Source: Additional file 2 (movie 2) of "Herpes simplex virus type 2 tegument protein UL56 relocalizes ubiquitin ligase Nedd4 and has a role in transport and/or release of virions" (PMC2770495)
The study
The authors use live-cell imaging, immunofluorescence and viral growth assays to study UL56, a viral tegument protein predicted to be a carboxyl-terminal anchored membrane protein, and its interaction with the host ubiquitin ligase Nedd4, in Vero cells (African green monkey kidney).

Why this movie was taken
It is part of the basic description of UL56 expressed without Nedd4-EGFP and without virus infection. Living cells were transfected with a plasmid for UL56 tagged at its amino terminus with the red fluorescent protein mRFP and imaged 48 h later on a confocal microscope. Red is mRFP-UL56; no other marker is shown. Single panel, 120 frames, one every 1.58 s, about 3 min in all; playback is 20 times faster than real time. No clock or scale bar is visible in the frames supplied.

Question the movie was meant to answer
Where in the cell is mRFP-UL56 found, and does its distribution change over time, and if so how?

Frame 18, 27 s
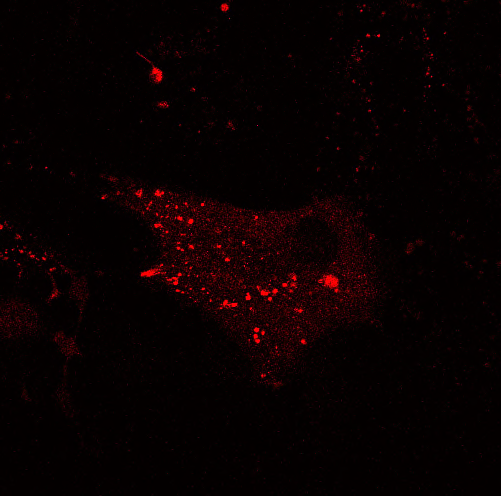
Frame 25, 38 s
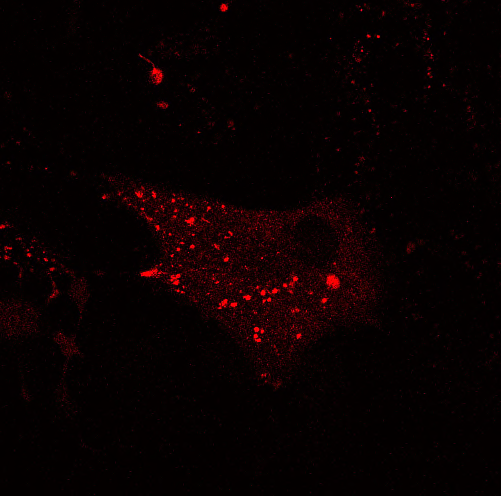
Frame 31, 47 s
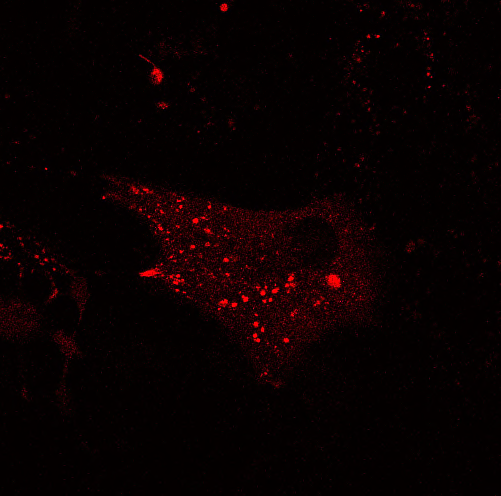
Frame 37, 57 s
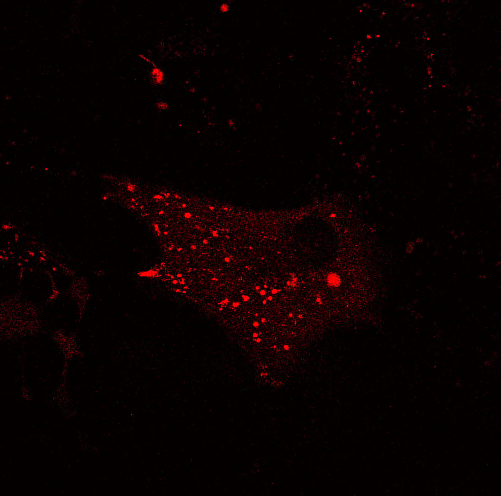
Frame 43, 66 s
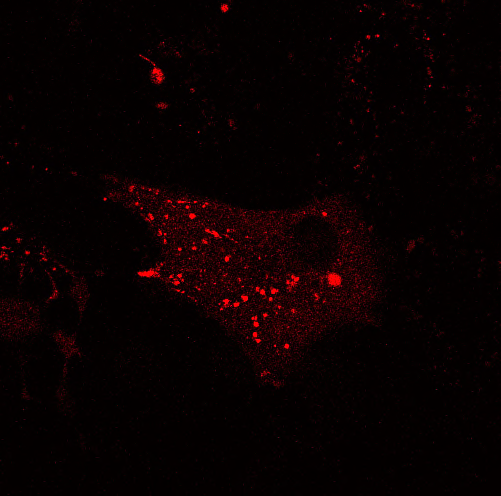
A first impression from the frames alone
The large juxtanuclear UL56 body makes a slow out-and-back excursion and ends closer to the row than it began. Seen: the body holds position until about 21 s, shifts away from the row by 27 s, creeps further until about 70-81 s, then comes back past its start by about 130-137 s and stays there. The excursion is a modest fraction of a nuclear width, while the nucleus and lower trio do not follow it. The notes logged small creeps but never joined them into one reversal. Inference: the body is probably being pulled, by microtubules, motors on its surface or a moving centrosome/Golgi, since a passive aggregate in stationary cytoplasm should jitter rather than move one way and then the other over a minute. The outward shift falls close to the release of an edge carrier (27-38 s). The return overlaps the arrival of carriers from the row (117-125 s), so tethered carriers could be part of the pull.

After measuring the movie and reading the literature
Large viral-protein body drifts out and back
In one cell, a clump about 3.6 micrometres wide carrying a herpesvirus protein beside the nucleus slides about 2 micrometres away from a row of smaller spots over about a minute and then returns about 3 micrometres, while the nucleus and fixed references do not make this sideways movement.

What cannot be tested comes first: this movie has no microtubule, centrosome or compartment marker and no drug, so the cause of the movement is inferred. The count is one body, one cell, one reversal.

The movement is real. The centroid, followed in all 120 frames at three thresholds, is still for about 12 s, moves away from the row by about 8 px until about 78 s, returns about 11 px by 134 s, and ends closer to the row. That is about 2 um out and 3 um back with a scale estimated from Fig. 1B. The nucleus, lower trio, cell edges and a fixed bead do not make this sideways movement. More than half of the slow upward drift is shared with the nucleus and should not be counted.

The body does not just jitter. It is the most persistent of the slow objects compared (0 of 22 in-cell tracks have as high an exponent), and only 1 of 22 makes as large an out-and-back, although 7 of 22 cover as large a range. Against this, if its steps are kept in short runs and each run is given a random direction, ranges as large come up in 14-29% of trials. So persistent runs are shown, but one reversal needs no special trigger. A large spot in movie 3 also goes in and out (1 of 1 red movies), with uncertain linking at mergers.

The link with carriers is mostly not supported. The outer knob leaves after about 69% of the outward move, and about 62% of the return precedes the docking of carriers; attached side does not predict velocity. However, a thin extension points towards the row at about 70-81 s and fades as the return begins. This keeps a pull from outside open (0.2). Neighbouring spots give a mixed answer: in the return, 2 of 6 move towards the body and 4 of 6 the same way as it, so local flow is not excluded (0.12). A moving centrosome or Golgi is also open (0.2).

The leading account is a large membrane cluster moved by opposing motors (0.45). The paper already says that UL56 puncta of varied sizes pause, merge and change direction, without singling out this body. The nearest outside paper moves 1-5 um phagosomes at speeds of the same order, but describes large ones as less bidirectional. What is left as new is one measured case of a large juxtanuclear UL56 body that goes both ways: modest, and ordinary in kind.

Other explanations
1. Tethers or attached carriers pull it (0.2, raised). For: knob on the outer side during the outward phase; a thin row-side extension at about 70-81 s that fades as the first return step begins (attached signal L 11-16 at 66-76 s); strand and docking at about 125 s. Against: the knob is already there while the body is still and detaches at about 32 s, after about 69% of the outward move; about 62% of the return is done by 117 s, before the carriers reach the body; almost no attached signal at 98-115 s; side signal against velocity r = 0.30, circular-shift null 0.67.
2. Moving centrosome/Golgi carries it (0.2). For: juxtanuclear position; perinuclear UL56 in Fig. 2A. Against: row spots do not move as a group with it. No marker, not excluded.
3. Passive carriage by bending microtubules or flow (0.12). Neighbour test is mixed: during the return 2 of 6 row spots move towards the body (+1.3, +6.7 px) and 4 of 6 move the same way as it (-0.6 to -7.7; body -10.8). Outward, 2 of 6 move with it, 2 against it (-5.4, -5.8) and 2 hardly move. Against one uniform flow, but local flow is not excluded.
4. Stage, cell, focus or threshold artefact for x (0.03): against it, bead, nucleus, edges, stable area, three thresholds.

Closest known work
Nearest: PMC2770495 (opened; source): UL56 puncta move both ways and change direction. Left as new: the same for one 3-4 um juxtanuclear body, measured.
Nearest outside: PMC13507173 (opened, passages): 1-5 um phagosomes moved by many dyneins at about 25 nm/s; cites 1 um ones as bidirectional, 3 um ones as persistent. Same size and order of speed; differs in organelle and in mostly one-way motion.
PMC10662051 (opened, passages): dynein plus kinesin-3 vesicles in vitro with runs, pauses, reversals.
PMC8394768 (opened, passages): endosomes switch between persistent and anti-persistent motion; small endosomes.
PMC4930482 (opened, passages): relatively immobile perinuclear endosome/TGN cloud; contrast.
PMC7348834 (opened, passages; review): centrosome shifts; for the centrosome rival.
PMC6585060 (opened, passages): pseudorabies UL56 at Golgi/TGN and puncta in Vero; location, no tracking in passages read.
PMC5954897, PMC11130734 (abstracts only): phagosomes with opposing motors.

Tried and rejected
Carrier release as trigger and carrier arrival as start of the return: timing does not fit. Attached side against velocity: no association above null. Reversal as statistically special: not supported by block randomisation. My own first statement that row-end spots converge on the body: narrowed to 2 of 6. My own first statement that many spots do the same: wrong for out-and-back (1 of 22), right only for range (7 of 22); the earlier 33-track list mixed in objects outside the cell. Discarded: first nuclear fits, wrong debris coordinates, several peak-seeded tracks that jumped between spots.

